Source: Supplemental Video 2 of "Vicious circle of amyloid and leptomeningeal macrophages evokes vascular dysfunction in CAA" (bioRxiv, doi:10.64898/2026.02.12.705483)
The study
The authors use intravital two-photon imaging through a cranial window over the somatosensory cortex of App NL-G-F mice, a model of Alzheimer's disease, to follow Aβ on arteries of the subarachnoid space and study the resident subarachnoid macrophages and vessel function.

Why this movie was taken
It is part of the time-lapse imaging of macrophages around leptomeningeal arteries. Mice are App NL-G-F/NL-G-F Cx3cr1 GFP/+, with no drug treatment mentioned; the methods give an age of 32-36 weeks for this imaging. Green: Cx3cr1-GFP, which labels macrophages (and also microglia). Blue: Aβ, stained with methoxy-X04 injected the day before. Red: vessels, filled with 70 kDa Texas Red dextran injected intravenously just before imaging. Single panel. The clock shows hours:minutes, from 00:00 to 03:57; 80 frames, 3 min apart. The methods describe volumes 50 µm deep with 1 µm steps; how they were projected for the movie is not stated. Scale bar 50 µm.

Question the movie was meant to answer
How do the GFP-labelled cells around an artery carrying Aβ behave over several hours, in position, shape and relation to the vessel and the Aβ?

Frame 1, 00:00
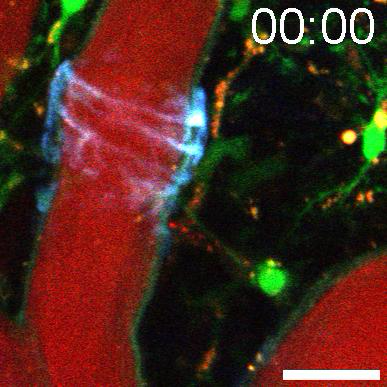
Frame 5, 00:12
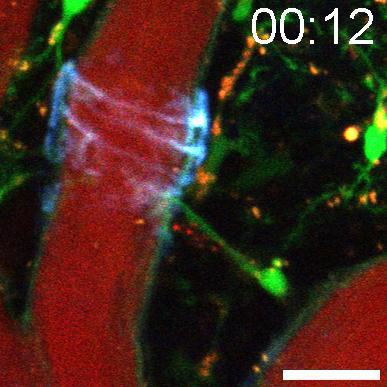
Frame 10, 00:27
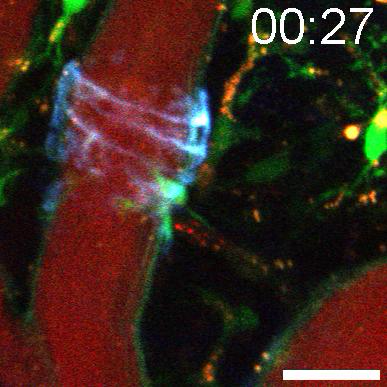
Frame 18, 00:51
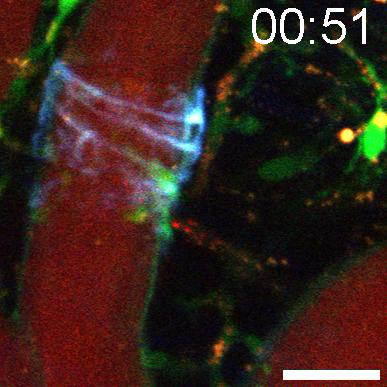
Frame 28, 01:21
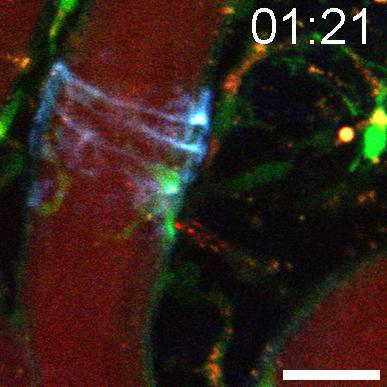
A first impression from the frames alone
The amyloid-bearing segment follows slow calibre swings in step with bare wall but with smaller amplitude, so it bulges whenever the artery constricts. Seen: the bare lumen starts near 55 µm, widens to about 75-80 µm at 01:36-02:18, narrows by 02:54, reopens at 03:18-03:21 and is narrow again by 03:39. The amyloid-bearing segment changes in the same direction each time but by less (about 15% against 23-29% between 02:06 and 02:54). The edge straightens in dilation and bows outward in constriction, and does so more than once in the same vessel. Known: vascular amyloid is associated with smooth muscle loss and impaired reactivity. Inference: the deposit acts as a stiff or weakly contracting cuff within a wall whose tone still varies, so neighbouring bare wall serves as an internal control. The swings last minutes to tens of minutes, slower than classical vasomotion, and their cause (anaesthesia, systemic pressure, local tone) is unknown.

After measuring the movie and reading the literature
Amyloid-ringed artery segment changes width less
In one mouse brain-surface artery that twice narrowed by about a third, the stretch ringed by amyloid narrowed much less (roughly a tenth at its outer edge), so it stood out as a bulge mainly when the rest of the artery was narrow.

What cannot be tested here comes first: there is no raw z-stack, no amyloid-free artery, no vasodilator and no pressure record, so the cause of the swings and the mechanism at the ring are inferred.

One artery on the brain surface carries one ring of amyloid between two bare stretches. Over four hours the bare lumen went from about 55 to 80 µm, back to 55, up to 80 for two frames and down again. In 2 of 2 large narrowings the ring moved at the same moments but far less: its outer width, from the amyloid stain alone, fell 10% and 8%, the bare outer wall 31% and 29%. The first reader's observation is confirmed.

Tracked amyloid landmarks on opposite walls give the same small change. The ring-to-bare slope is stable through the movie and grades from dense ring through sparse amyloid to bare wall. Longitudinal stripes in bare wall strengthen when it is narrow, as a folded elastic layer would. Against this, the background dims, blurs and shifts when the artery is wide, so some movement in depth is likely; it should not spare only the middle segment.

The outer bulge depends on state: ring and bare outer widths nearly match when wide and differ by about 20 µm when narrow. That figure includes the amyloid layer. In lumen, after correcting for stain leaking into red, the excess is only about 5 µm when narrow, and the value depends on the correction. The ring yields less as it widens, which fits a stiff element, but stiff deposit, lost muscle and passive pull cannot be separated. A slight delay of the ring is not excluded. It behaved the same before and after the macrophage arrived.

The paper's other movie, a second artery followed weekly, agrees partly: bare lumen differs about 38% between wide and narrow weeks, ring outer width about 20%; but the site lumen was never wider than the downstream wall.

The nearest paper I opened is the source itself, which already reports wider, less variable amyloid segments from 60 s recordings and less smooth-muscle actin there. Human amyloid vessels are stiffer, APP23 arterioles lose vasomotion, yet APP/PS1 segments showed smaller diameter and higher pulsation. The mechanism is therefore ordinary. What I did not find in print is the tone dependence of the bulge, seen in one artery, and its possible bearing on static diameter and aneurysm counts.

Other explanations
1) Z-drift or projection change as the whole cause (about 12%); not testable without stacks. FOR: background green falls when the artery is wide (r = -0.93), background sharpness too (-0.91), ring blue mean (-0.70) and sharpness (-0.50) also vary, the field shifts about 4-6 px, and a tissue landmark pair changes from 104 to 95.5 µm; the 50 µm stack is thinner than the 80 µm vessel. AGAINST: a depth shift giving about 30% in bare wall above and below should not spare the segment between. It may bias absolute values.
2) Methoxy bleed into red: real, and makes ring lumen uncertain; it cannot explain the blue-only outer width and landmarks.
3) Fixed aneurysm with constant extra calibre: about 5%; outer widths nearly match when wide.
4) Systemic pressure, arousal or anaesthesia as driver of the swings: compatible, not exclusive; the neighbouring large vessel's edge also moves (r = -0.61). Imaging anaesthesia was not found in Methods.
5) Arriving macrophage causes the stiffness: against; ring already wide in frames 1-8 and the slope is unchanged later.
6) Delayed (viscous) ring response: not settled. AGAINST: no lag peak at 3 min. FOR: normalised ring narrowing is slower (0.5 at about 4 frames v 2-3, and 2 v 1), and the ring is below the static curve in the fast dilation (-1.62, -0.56 µm). A concave static relation explains most of the first.

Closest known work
Nearest, opened: the source preprint 10.64898/2026.02.12.705483, Figure 4D-F. Same: Aβ segment wider and less variable than Aβ-free wall. Left as new: large hour-scale swings, the amplitude ratio in one artery, and dependence of the bulge on tone.
PMC12096159 (opened, passages): APP23 awake pial arterioles lose vasomotion with age, more than with each arteriole's amyloid; also subtracts methoxy bleed. Same kind of loss; no ring against bare wall over hours in the passages read.
PMC7643327 (opened, passages): APP/PS1 surface arteries, CAA-positive against CAA-negative segments; pulsation higher and diameter smaller with CAA. Opposite direction, heartbeat timescale, other model: counts against a general rule.
PMC12136096 (opened, passages): human CAA vessels >300% stiffer, ring-shaped Aβ, muscle loss with larger and more variable diameter; post mortem.
PMC12822721 (abstract in search only): reactivity deficit follows muscle loss.
From memory, not retrieved: Kimbrough et al. 2015 on vascular amyloid as a rigid exoskeleton; a lead only, which lowers novelty.

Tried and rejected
Uncorrected red half-maximum in the ring: corrupted by bleed. Permanent aneurysm: outer widths match when wide. Macrophage as cause: slope unchanged. Viscous lag: not established, some signs for it remain. Landmark pair R-R2 mis-tracked in the first dilation and was dropped. First S1 tracing used the wrong amyloid node in three weeks and was redone; automated blue width is unreliable before week 32. Bare position s = 100 failed (no value) in the epoch-median repeat of; the bare comparison there rests on s = -105, and a check supplies the lower wall.

